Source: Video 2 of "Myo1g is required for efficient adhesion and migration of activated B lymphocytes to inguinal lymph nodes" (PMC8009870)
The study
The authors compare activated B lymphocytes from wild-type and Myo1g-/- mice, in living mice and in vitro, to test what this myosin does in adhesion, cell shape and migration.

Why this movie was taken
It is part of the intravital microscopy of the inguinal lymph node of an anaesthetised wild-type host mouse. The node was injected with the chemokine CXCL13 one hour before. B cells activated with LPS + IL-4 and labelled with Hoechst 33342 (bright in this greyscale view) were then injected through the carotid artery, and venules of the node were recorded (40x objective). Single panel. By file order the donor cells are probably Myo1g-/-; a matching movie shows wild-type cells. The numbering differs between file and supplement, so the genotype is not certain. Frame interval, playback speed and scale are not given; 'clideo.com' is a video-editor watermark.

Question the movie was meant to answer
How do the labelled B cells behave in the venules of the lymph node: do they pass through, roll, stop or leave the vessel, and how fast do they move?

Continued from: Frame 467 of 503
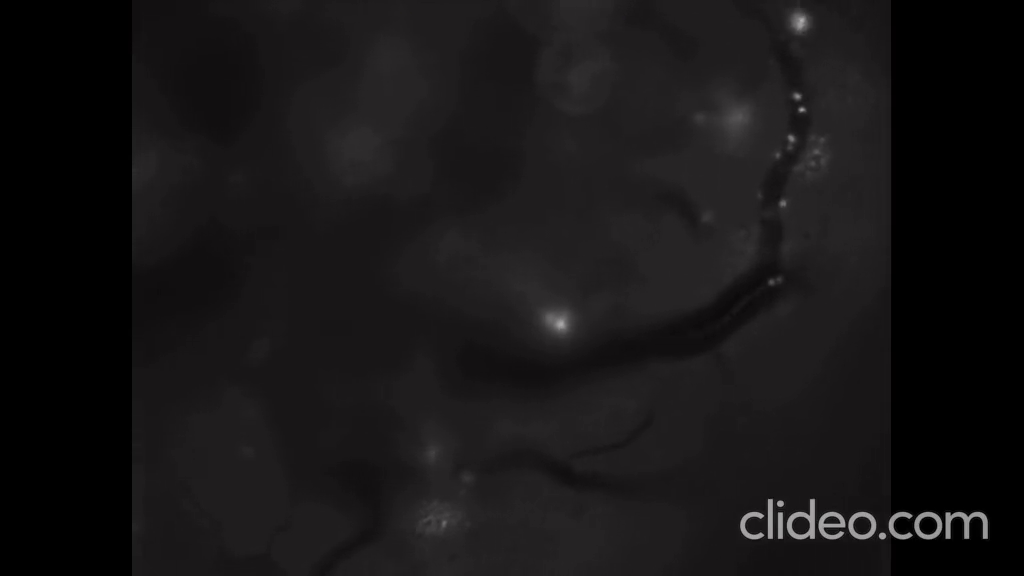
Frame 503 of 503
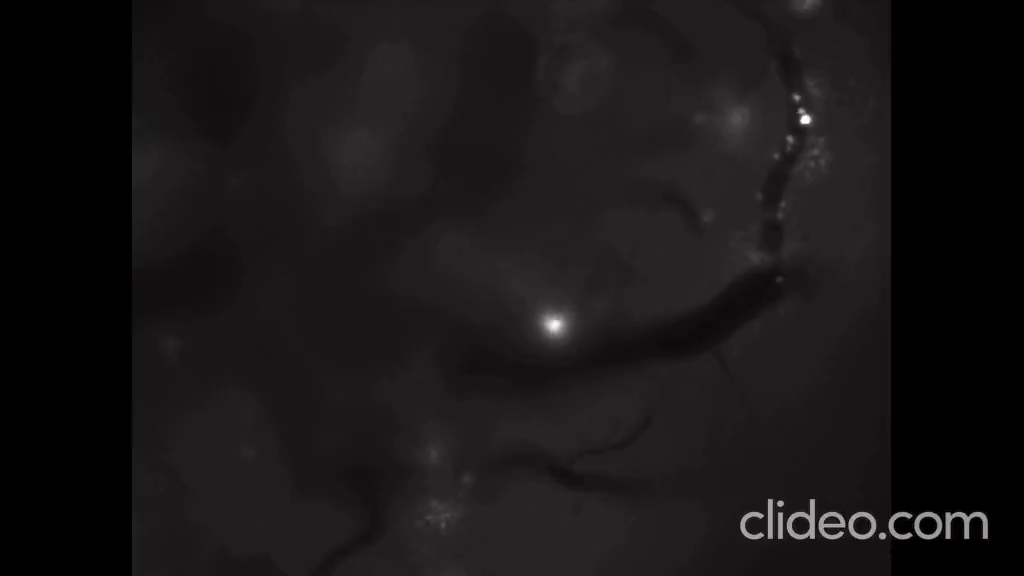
A B cell is captured from the flow: the bright cell that had just entered the narrow venule advances toward the junction at rolling pace, slows beside the first residents, then holds at the outer wall for the last twenty or so frames, not moving measurably over the final dozen. This is the string's first visible gain. Slowing before stopping fits tethering followed by integrin locking, possibly triggered by chemokine, although a longer pause before release cannot be excluded. The late arrival beside the wide venule also stays, shifting only very slowly along the wall, as a crawling or barely rolling cell would.

The reverse happens at the junction: one of the paired spots creeps away from the other, moves farther with each frame, and is gone within about ten frames, while its partner does not move. It was therefore a separate body, most simply a cell losing its grip and slipping into the wide venule. A fast bright cell sweeps past just as it leaves, but the creep had already begun, so that cell is not needed to explain the release.

Streaks in the thin lower branch and on the curved path above the wide venule suggest fast transit, and the brighter signal beside that venule at the end is probably a new arrival overlying the residents. Cells transit, probably roll, arrest and sometimes let go, but none visibly exits; any effect of Myo1g loss needs comparison with the wild-type movie.

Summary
In lymph node venules, blood delivers lymphocytes and the vessel wall selects which ones to hold, typically through selectin tethering followed by chemokine-triggered integrin arrest. These molecules are not visible here. At frame 1, B cells or small labelled bodies already line the narrow venule and its junction with the wider one, and most keep their places to frame 503, apart from small tissue drift. New cells keep arriving unevenly. In the narrow venule they move from the far end toward the junction and into the wide venule: one rolls the whole length between frames 84 and 120 with a stop on the way, two roll in tandem at 153-174, and another crosses in about three frames at 185-188. Some are held and then released, at 70-96 and twice near the junction at 437-454. A few are captured in view: beside the wide venule at about frames 169 and 455, near the small lower vessels at about 237, and in the string at about 481. One old junction cell lets go at about 480-488. Around frames 306-320 the focus slides deeper and returns, and the original residents reappear.

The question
The movie answers most of this. Stopping is clear: the residents persist throughout, and the cell that stops beside the wide venule at frame 169 is still there more than 250 frames later; the late arrest in the string is followed for only about twenty frames. Passing through is also clear, from tracked cells and from streaks (244, 273, 282). Rolling is well supported, because in the same vessel some cells need about twenty to thirty frames for a distance that others cover in three, and single cells stop and start. Slow, uneven flow is a weaker explanation. Exit is not seen; B cells in another node took about three minutes to cross the endothelium [PMC9715433], so the clip may be too short, and blur from depth could hide it. Speeds can be compared within the movie but not converted without scale and frame interval. The wild-type movie also shows residents, a slow mover, streaks and a resident that lets go, so these behaviours alone do not reveal a Myo1g effect; one movie of each, with different playback, cannot give rates.

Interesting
Capture seems to favour particular wall sites: two newcomers stop beside the same residents next to the wide venule, another beside the first residents of the string. Sticky endothelium, contact between B cells or local flow could explain this; the few events make it tentative. B cells in other node venules cross at hot spots [PMC9715433], though that is a later step. Mapping many arrests against ICAM-1, displayed chemokine and local shear would test it.

Many residents are smaller than newcomers and grow dimmer through the movie. The steady fading fits bleaching, with focus also contributing; some small spots may be fragments of dying cells or host cells that took up dye. I am fairly sure of the difference, not its cause. A cytoplasmic label, a death marker and a host leukocyte marker would separate these.

Adhesion is reversible even after a long hold: one of the paired junction spots stays put for most of the movie, then creeps, speeds up and is gone by frame 489. Weakening integrin bonds or rising shear could release it, and I cannot tell which; a lost fragment would look similar. Faster three-dimensional imaging with flow tracers, with and without LFA-1 or VLA-4 blockade, could test this.

